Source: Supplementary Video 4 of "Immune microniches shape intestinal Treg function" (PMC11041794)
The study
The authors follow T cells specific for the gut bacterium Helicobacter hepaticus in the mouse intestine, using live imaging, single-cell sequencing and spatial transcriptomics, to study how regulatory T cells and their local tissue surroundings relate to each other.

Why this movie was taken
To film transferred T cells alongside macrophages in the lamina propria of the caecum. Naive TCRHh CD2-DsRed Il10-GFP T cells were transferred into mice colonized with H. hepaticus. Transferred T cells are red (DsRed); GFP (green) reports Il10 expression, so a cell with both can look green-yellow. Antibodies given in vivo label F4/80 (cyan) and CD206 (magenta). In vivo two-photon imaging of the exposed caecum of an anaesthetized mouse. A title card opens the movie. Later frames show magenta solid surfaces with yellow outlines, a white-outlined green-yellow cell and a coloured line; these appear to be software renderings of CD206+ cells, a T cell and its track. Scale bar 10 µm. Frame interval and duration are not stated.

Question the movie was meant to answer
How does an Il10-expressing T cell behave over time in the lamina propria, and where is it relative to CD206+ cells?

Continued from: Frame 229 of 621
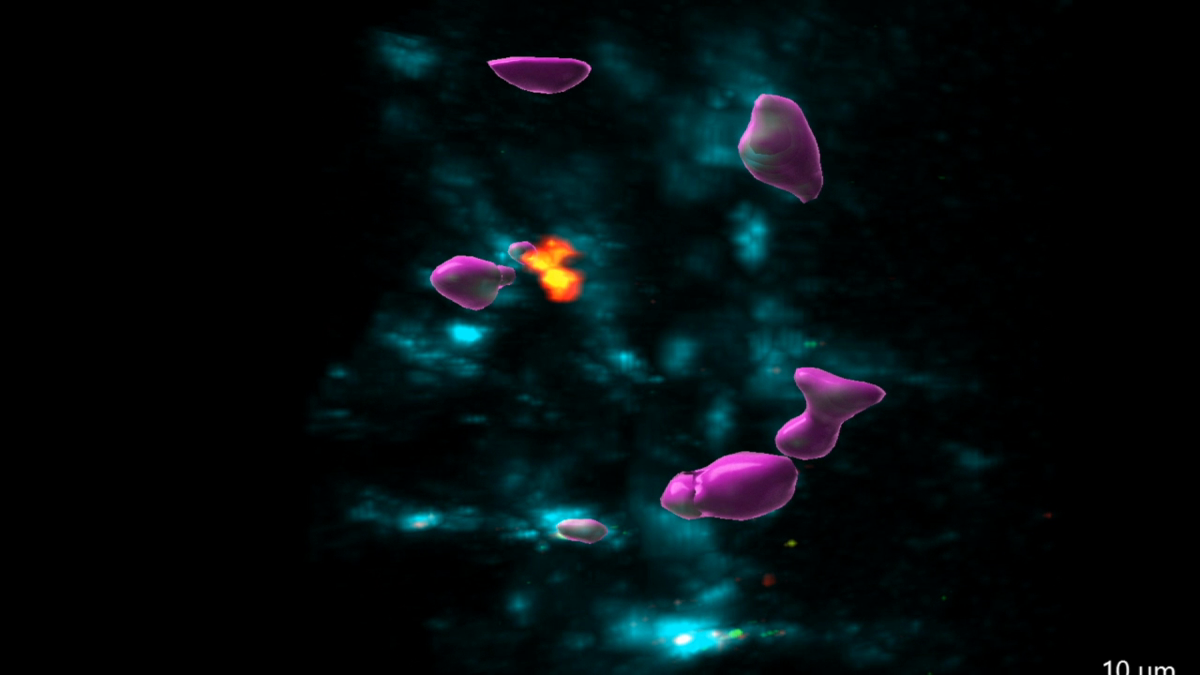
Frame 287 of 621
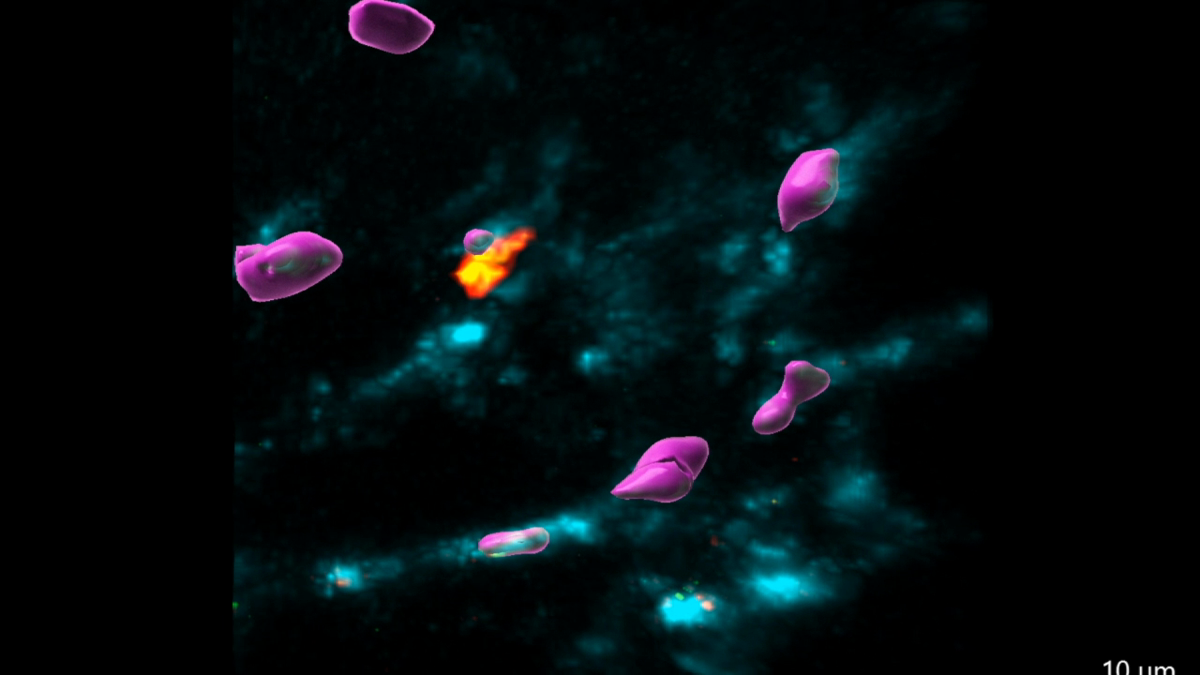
The TCRHh cell keeps company with one small CD206+ piece but is not joined to its larger CD206+ neighbour. As the turning view nears face-on, their gap opens to a little over one T cell length, all structures shifting in step, so this is separation revealed rather than migration.

The second small CD206+ piece passes across the larger cell and seems to emerge on the side away from the T cell, where it also lay in the first face-on view. It is therefore a companion of the larger cell, with no sign of reaching toward the T cell. The first piece still abuts the T cell, now along its flank rather than its tip, keeping local apposition plausible but a synapse unproven.

The T cell's two lobes merge into one tapered body, making depth blur likelier than constriction or two cells. GFP is strongest in the broad part, DsRed dominating the tip, perhaps because little cytoplasm lies there.

F4/80 signal resolves into strands, one bearing an elongated CD206+ cell. These macrophages may line crypts or vessels, though neither is labelled; in mouse small and large intestine, CX3CR1+ lamina propria macrophages form a network closely wrapped around blood vessels (PMC7067862).

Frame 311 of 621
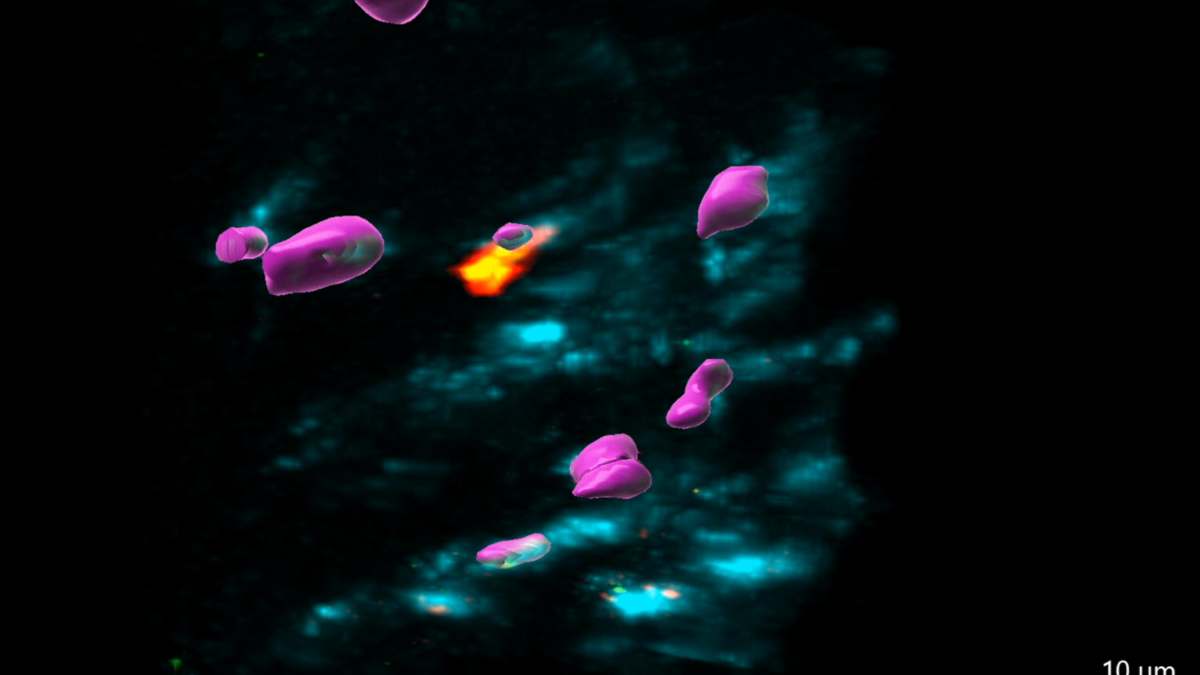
The TCRHh cell shows no migration of its own: the volume keeps turning, so its narrowing gap to the larger CD206+ neighbour is foreshortening while the rest of the tissue shifts in step.

The small CD206+ piece slides from the T cell's flank over the base of its tapered tip. It is therefore probably offset in depth from the T cell body, which slightly weakens the case for broad membrane contact, though it never leaves the cell's outline. The tip turns paler, probably because F4/80 signal now lines up with its DsRed, so a macrophage process may lie there. A brighter F4/80+ body near the T cell slides further past it and is more likely a neighbour at another depth.

The second small CD206+ piece separates from the larger cell on the side away from the T cell, beside F4/80 signal. It looks like a separate body, not a process reaching for the T cell. GFP stays strong, so Il10 reporter expression appears unchanged.

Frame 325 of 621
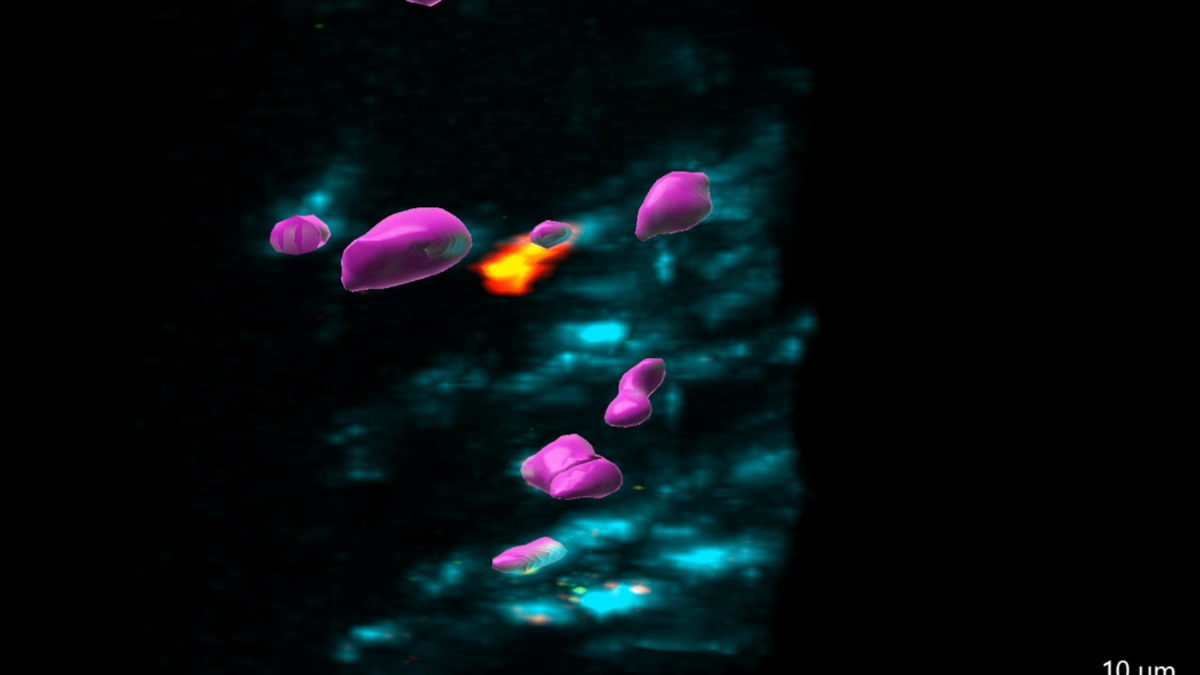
The TCRHh cell is still not migrating toward its larger CD206+ neighbour. Their gap shrinks almost to nothing, but smoothly and in step with the turning of the whole tissue, so this repeats the earlier foreshortening and adds no evidence of contact.

The small CD206+ piece stays with the T cell, sliding a little further along its tapered tip toward the upper margin. Because it remains within or against that outline while other neighbours slide apart, close apposition at the tip remains the best-supported relationship, although a macrophage process cannot be told from a segmentation fragment.

The second small CD206+ piece now stands clear of the larger cell, which supports its being a separate body. Lower in the tissue, the two halves of a cleft CD206+ object slide past each other, so it is probably two abutting macrophages at slightly different depths, or one lobed cell split by the rendering. GFP stays strong in the T cell body, giving no sign of changed Il10 reporter expression.

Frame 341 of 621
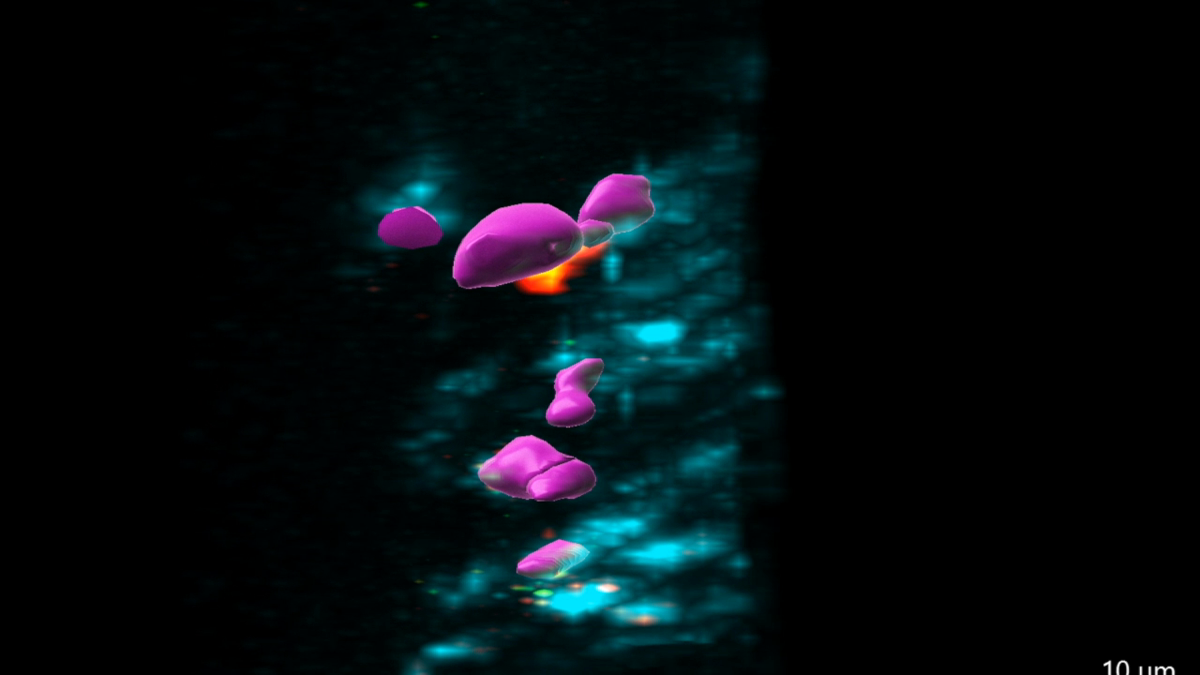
The TCRHh cell is not being engulfed, although most of its GFP-rich body disappears behind the larger CD206+ neighbour. Their outlines meet and then overlap smoothly while the whole tissue shifts in step, so the turning view is placing one cell behind the other. Earlier, the T cell seemed to lie in front. The reversed order fits two separate cells side by side in the tissue, now viewed from the opposite side.

A CD206+ cell beyond the T cell's tapered tip also comes into line with it by foreshortening, so the apparent chain of CD206+ cells around the T cell does not demonstrate a cluster of contacts. The small CD206+ piece still travels with the tip, keeping it the best candidate for true apposition.

The fall in visible GFP is explained by masking and says nothing about Il10 transcription. What remains exposed is mostly the DsRed-dominated margin, with GFP still evident beside it. Migration remains untested.

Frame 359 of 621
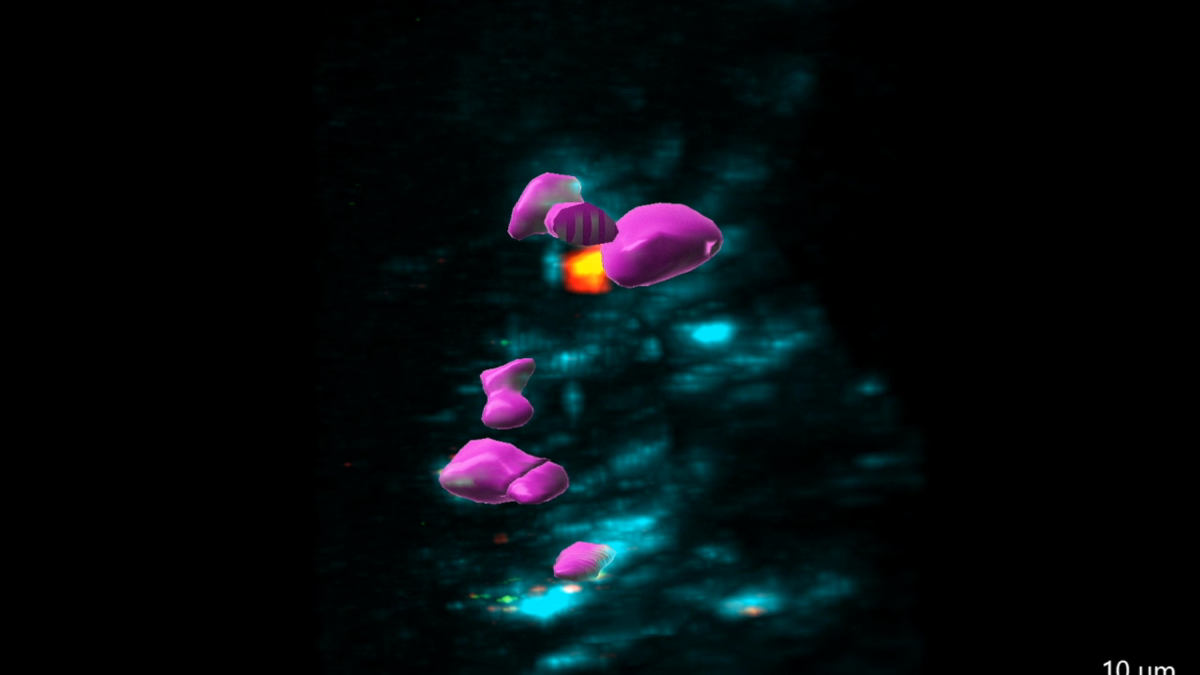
The TCRHh cell has kept its Il10 reporter on. Its GFP-rich body re-emerges from behind the larger CD206+ cell, first as a DsRed-dominated rim and then with strong GFP and DsRed overlap, confirming that the earlier dimming was masking. The block-like shape is an oblique, partly covered view, not rounding up.

The view is still turning, and the different rates of sliding give the depth order: the second small CD206+ body is nearest, then the larger CD206+ cell, then the T cell, with the CD206+ cell beyond its tip farthest. The T cell therefore lies between CD206+ neighbours, but their new overlap is alignment, not clustering. The second body's flat face suggests the imaged volume cuts it off, so it may be part of a bigger macrophage.

The small CD206+ piece and tapered tip are now hidden, leaving their apposition unchecked. An F4/80 patch briefly overlaps the T cell's exposed flank, then separates, so it is probably only nearby. Migration remains untested.

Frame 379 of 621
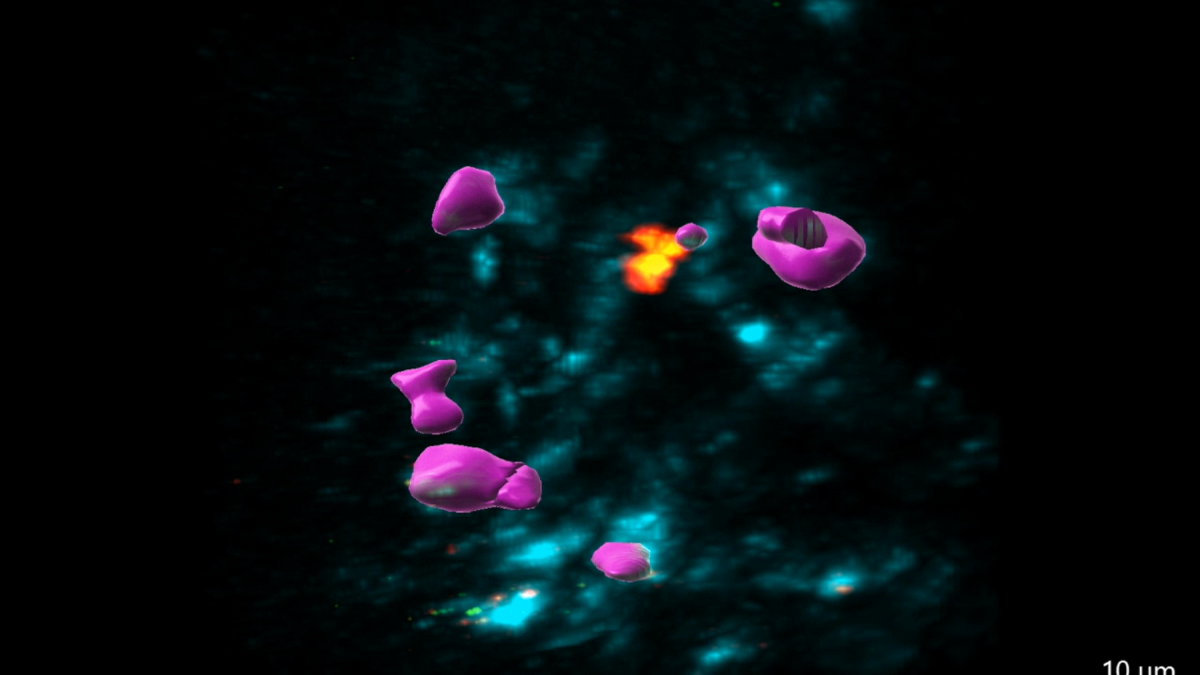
The TCRHh cell stands apart from its larger CD206+ neighbours but keeps its one close companion. As the view turns on, the larger CD206+ cell slides off to about one T cell length away, and the CD206+ cell on the other side draws further off. These widening gaps are minimum separations revealed by the new angle, not migration, and they confirm that the earlier cluster was an alignment.

The small CD206+ piece re-emerges still abutting a short extension of the T cell. Surviving opposite viewing angles makes true apposition there more convincing, though membrane contact and antigen recognition remain unshown.

The T cell again looks two-lobed, with GFP strongest in one lobe and DsRed dominating the margins. Because that waist recurs from another side, my earlier preference for depth blur was too strong: a real constriction, as in a crawling or probing cell, or two abutting cells are again plausible. The Il10 reporter remains evident, and migration is still untested.

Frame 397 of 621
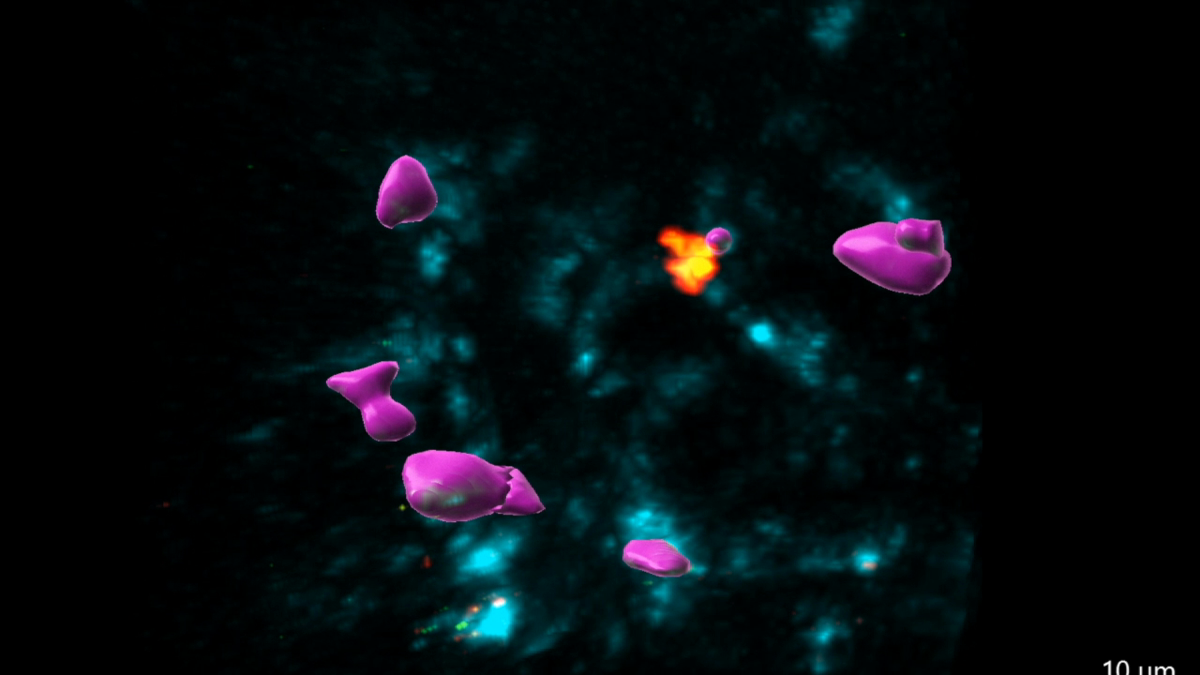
The TCRHh cell keeps its small CD206+ companion at its margin while its larger CD206+ neighbours prove farther away than the last view implied. The gap to the larger cell opens to more than one and a half T cell lengths, and the CD206+ cell on the other side stands about three lengths off. The whole tissue shifts in step, so these are better minimum distances, not migration. Sustained contact with either cell body now looks unlikely, although fine unrendered processes could still reach across.

The T cell's waist fills in as its lobes crowd together, leaving a ragged outline with a GFP-rich centre and DsRed-dominated edges. A single irregular cell, probably with uneven depth blur, fits this better than two cells, but does not exclude them. Il10 reporter signal persists.

F4/80 strands now more clearly border a dark space, with the T cell at its edge. The cell may sit in lamina propria beside a crypt, though no epithelial marker confirms it.

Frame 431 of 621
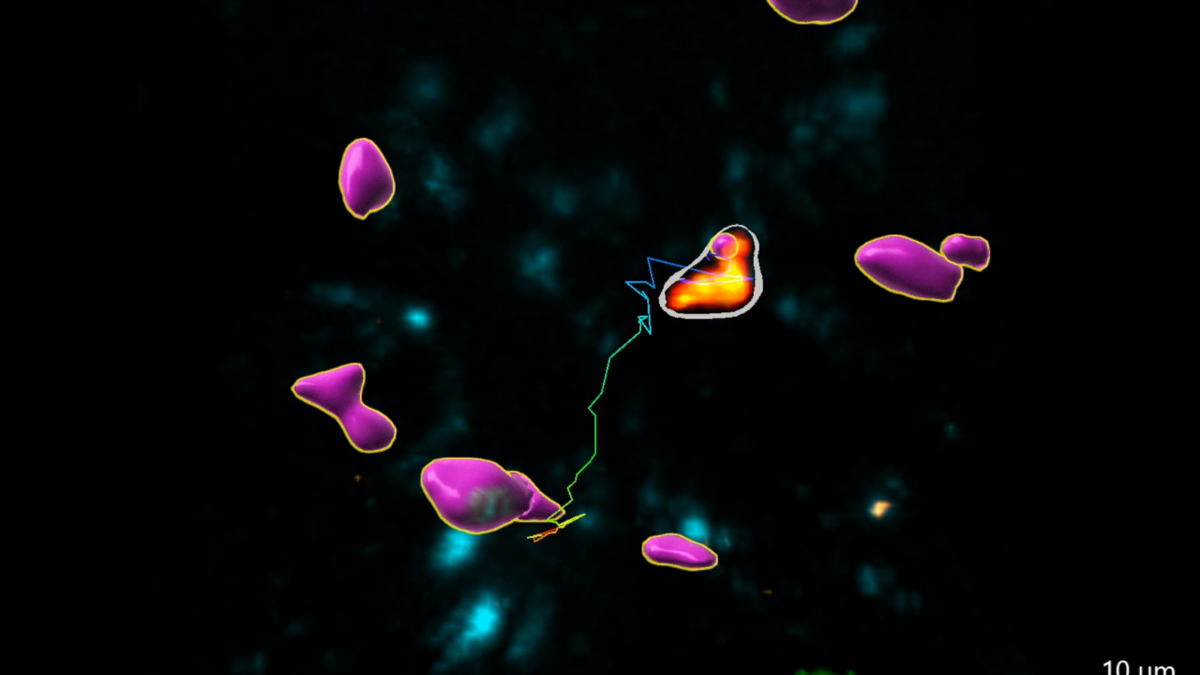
The TCRHh cell now begins to change shape on its own, because the turn is over and the recording in time starts here. It goes from a ragged, compact body through several outlines to an angular one with two limbs, with only small net displacement. This probably reflects actin-driven probing or repolarization. The F4/80 background also shifts between time points, sometimes as far as the cell does, so part of the cell's jitter is tissue motion. F4/80 signal drops by roughly half almost at once, which fits bleaching, focus or display better than any change in the macrophages.

The CD206+ surfaces stay exactly fixed while the F4/80 around them moves, so they are probably a reference drawn from one time point, and closeness to them becomes less certain as time passes.

The authors' track is drawn in full. If the T cell's present end is the start, it implies local zigzagging, then a fairly straight run, then short back-and-forth steps beside the cleft CD206+ object. That would fit search followed by retention, but the journey is not yet seen.

The small CD206+ piece still overlaps one limb, and strong GFP there and in the other limb shows the Il10 reporter persisting as the cell remodels.

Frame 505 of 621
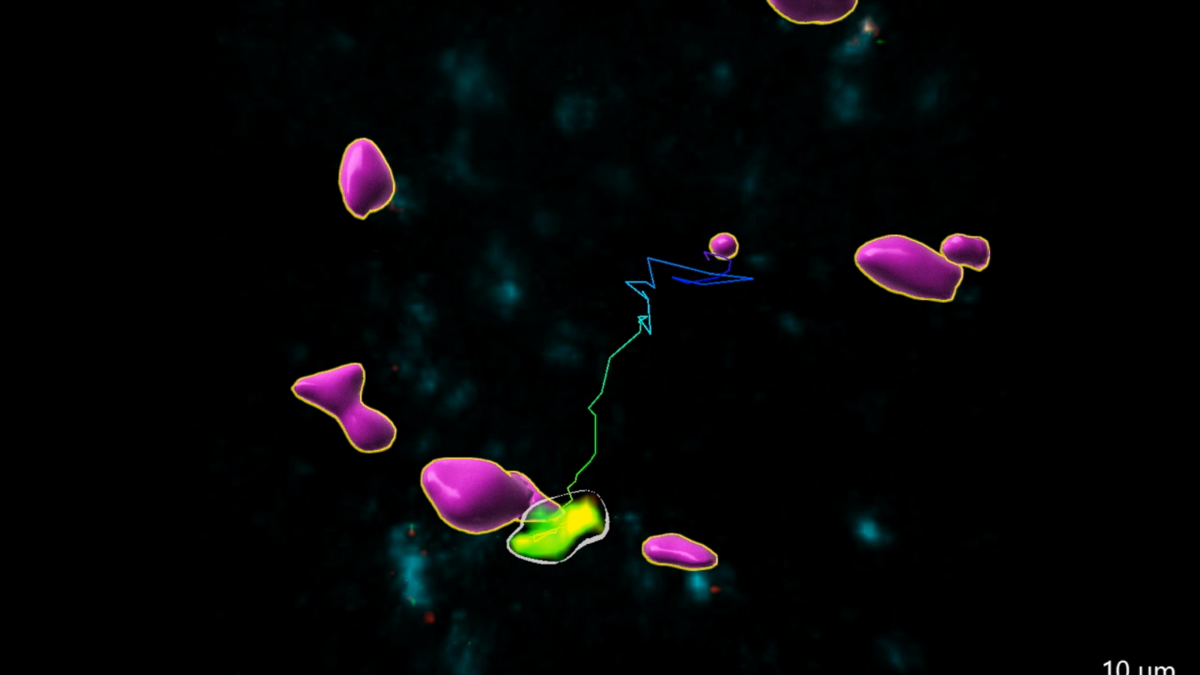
The TCRHh cell now migrates and then stops at the cleft CD206+ object. At first it seems to dart sideways and back, but the F4/80 background lurches too, in some steps by exactly as much, and the cell's outline is briefly torn into stripes. Much of that zigzag is therefore tissue motion rather than search. The cell then elongates and runs fairly straight for about two of its own lengths, a displacement the surrounding tissue does not share, as a polarized crawling cell would. By about 477 its leading end meets the object's narrow end, and it slows, turns and stays there. Antigen recognition, adhesion, local chemokine or confinement could each retain it. Depth is unchecked from this fixed view, and the fixed CD206+ surfaces do not follow the drifting tissue, so contact is plausible but unproven.

The run takes the cell away from the small CD206+ piece, so that proximity was transient.

GFP and DsRed both brighten as the cell wanders and begins its run, which suggests a change in depth or focus, although GFP gains more. After arrival GFP stays level while DsRed falls, so the shift in their balance there is loss of DsRed, probably bleaching or optical, and not evidence of rising Il10 transcription.

A second object carrying GFP without visible DsRed appears briefly at the edge of the field (about 431 to 457). It may be a host reporter cell or autofluorescence, and it does not meet the tracked cell.

